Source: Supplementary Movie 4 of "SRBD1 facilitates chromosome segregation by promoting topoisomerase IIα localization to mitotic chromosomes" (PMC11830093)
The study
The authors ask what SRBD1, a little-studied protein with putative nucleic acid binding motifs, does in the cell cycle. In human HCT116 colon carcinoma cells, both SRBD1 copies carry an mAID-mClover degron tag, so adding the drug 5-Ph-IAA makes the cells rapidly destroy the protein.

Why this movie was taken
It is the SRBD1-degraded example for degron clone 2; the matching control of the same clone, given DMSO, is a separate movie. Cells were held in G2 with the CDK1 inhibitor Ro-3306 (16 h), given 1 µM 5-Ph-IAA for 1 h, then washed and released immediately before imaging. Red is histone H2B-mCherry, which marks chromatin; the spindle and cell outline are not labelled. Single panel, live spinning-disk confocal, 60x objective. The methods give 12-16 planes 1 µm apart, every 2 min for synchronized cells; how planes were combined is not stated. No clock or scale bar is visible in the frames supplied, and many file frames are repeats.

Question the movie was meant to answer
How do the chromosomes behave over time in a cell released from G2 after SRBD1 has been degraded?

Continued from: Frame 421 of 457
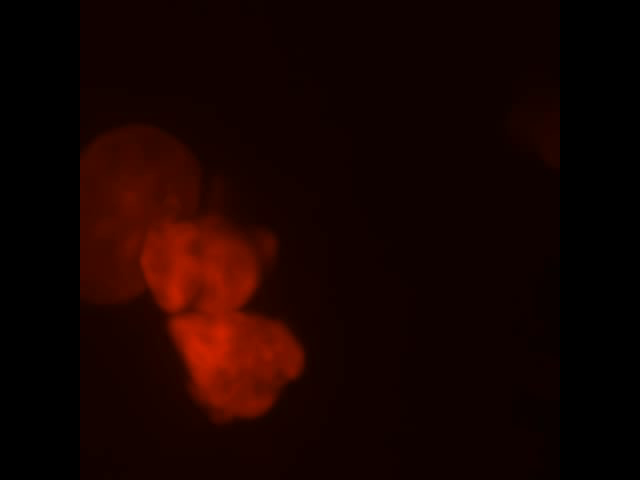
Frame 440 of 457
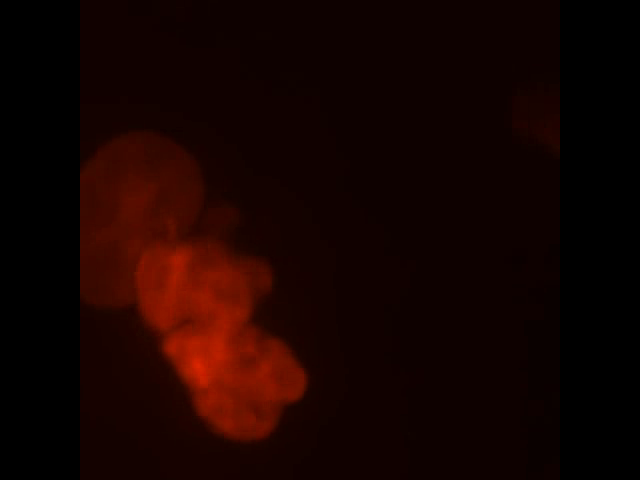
The daughter nuclei keep their abnormal, multilobed form as they settle into interphase, and the chromatin left outside them looks increasingly like a lasting product of this division. Over about four recorded steps (perhaps 8 min), the small piece beside the smaller nucleus comes to touch it and stays there. It may be a bud or a micronucleus pressed against the swelling nucleus; H2B cannot show whether envelopes separate them. The fainter second piece, doubtful before, now persists and becomes clearer, which favours a second micronucleus. A dim strand over the neighbour shifts with the smaller nucleus, so it may also be chromatin from this division.

The larger nucleus loses its small tip, completing the bud's apparent absorption, while its side lobe rounds out and its dense ridge remains. The line between daughters shrinks to a gap at one edge, so it no longer argues as firmly against a connection, although overlap in depth remains the simpler reading.

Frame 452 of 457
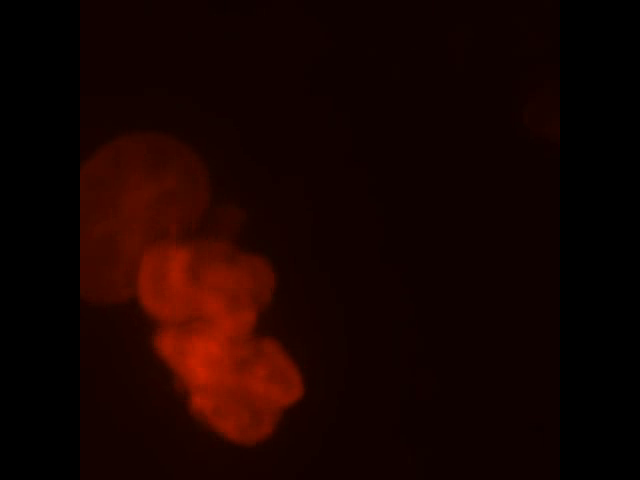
The daughter nuclei remain multilobed in early interphase, with no sign that they are rounding up. Over two recorded steps (about 4 min if the interval holds), the small piece touching the smaller nucleus broadens and blends into its outline as a rounded lobe. This weakens the separate-micronucleus reading: the piece is more probably a bud, or a micronucleus now overlapping the nucleus in depth. The fainter second piece persists apart and is now the better micronucleus candidate, though its envelope is unlabelled.

In the larger nucleus, the dense ridge becomes more diffuse, as decondensation or a slight turn could produce, while the side lobe stays set off by a notch. The dark line between the daughters opens slightly, then narrows again, so neither fusion nor shared cytoplasm is resolved.

Overall, this SRBD1-depleted cell condensed its chromosomes, aligned them slowly into a ragged plate, entered anaphase without parting its sisters, and formed misshapen nuclei that stay together. The DMSO control of the same clone also aligned slowly, but then separated two clean sets whose nuclei ended well apart. The failed separation, not the slow alignment, is therefore what distinguishes this cell.

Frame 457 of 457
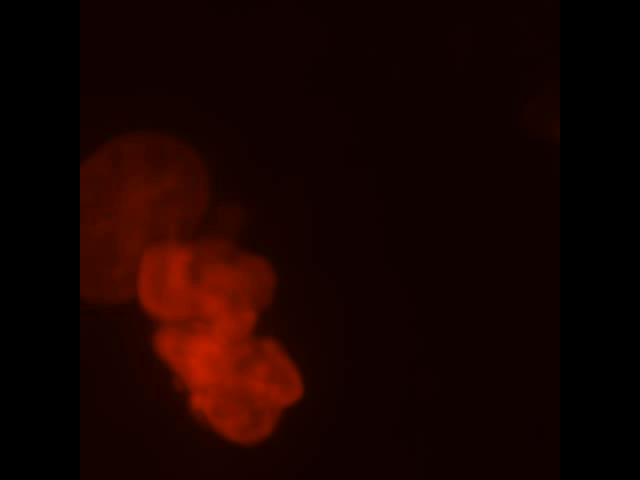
The daughter nuclei do not change here, because no new time point is recorded: the movie ends on the image already described. The two multilobed nuclei, the bright ridge with its chromatin-poor cleft in the smaller one and the faint outside piece are therefore as before, and that piece remains only a micronucleus candidate. The earlier steps already showed that the lobes persist for more than half an hour after the two masses separated, so the cell was not visibly correcting its uneven packaging by the time imaging stopped.

The daughters still touch along most of their shared border, with only a short dark gap at one edge. In the DMSO control of this clone, daughter nuclei move well clear of each other within half an hour of anaphase. Nuclei that stay this close after poor segregation may be joined by chromatin threads or share one cytoplasm; H2B without a membrane marker leaves both possibilities open. The recording also ends too early to show whether these daughters would arrest, suffer DNA damage or divide again.

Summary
To divide, a cell compacts its replicated DNA, attaches sister chromatids to the spindle, aligns them and then separates them, while topoisomerase II and condensin remove entanglements. This cell, released from G2 after SRBD1 degradation, begins with a large interphase-like nucleus (frame 1). It condenses its chromatin by frame 40 and loses its envelope around frame 44. Distinct rods are sorted while the whole set turns (frames 62–106). They gather into a ragged band with outliers (frame 145), appear face-on as a rosette (frames 194–199) and form an untidy plate (frames 208–241). At frames 242–253, about 66–68 min after envelope loss, the strands become finer and the plate opens into a rounded mesh, very probably anaphase onset. No gap opens: the mesh closes into a dense mass, stretches with chromatin filling its middle (frames 290–307), is pinched to a thick bridge and splits into two adjacent masses at frame 320. These decondense into multilobed nuclei that touch at the end. The file holds 77 images, each repeated for six frames, so times assume 2 min per image (about 152 min in all). Visible chromatin falls to about a quarter of its area near frame 172 and recovers, so part of the set was outside the imaged planes.

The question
After SRBD1 degradation, this cell's chromosomes condense into individual rods, align slowly and then fail to separate in anaphase. The DMSO control of the same clone makes the point (Supplementary Movie 2). It also shows scattered outliers, turning and slow alignment, and enters anaphase later, about 95 min after envelope loss. Its plate opens into fine strands in the same way, but two clean sets are apart within about 4 min and the daughter nuclei end well clear of each other. The SRBD1-degraded cell of clone 1 (Supplementary Movie 3) forms a tidier plate, yet repeats the mesh, dense mass, stretching and bridge. The defect that stands out is therefore sister separation. The plate here is also less tidy than the control's (length about 2.4 times width, against 3–4), but tilt and focus make that uncertain. H2B does not show why separation fails: entangled sisters and residual cohesion both remain possible. These are single example cells, so frequency is unknown.

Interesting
The whole chromosome set turns by about 30–40° per step while neighbours stay still (frames 62–91). The control set also turns, by up to about 30° per step, so the turning is probably not caused by SRBD1 loss. Rotation of the spindle or of the rounded cell could produce it; labelling tubulin and membrane would separate these.

The daughter nuclei keep their lobes, and some chromatin lies outside them (frames 353–457). Stretched or scattered arms were probably wrapped before they gathered. The lobing is clear, but the control's nuclei are also notched about 30 min after anaphase, where its movie ends, so later control images are needed. Micronuclei are only candidates; lamin and BAF imaging would show separate envelopes.

The daughters look unequal, but the smaller held about 46% of the visible H2B signal when they split, fell to 35% and returned to 46% (frames 320–412). Focus probably explains most of the difference; deeper image stacks would test it.

The daughters stay close and come into contact (frames 398–457), unlike the control's. Chromatin threads might tether them, or cytokinesis might have failed; crowding or overlap in depth is also possible, so my confidence is low. Staining for PICH, BAF or LAP2β would reveal fine threads, and a membrane marker would show whether they share cytoplasm.

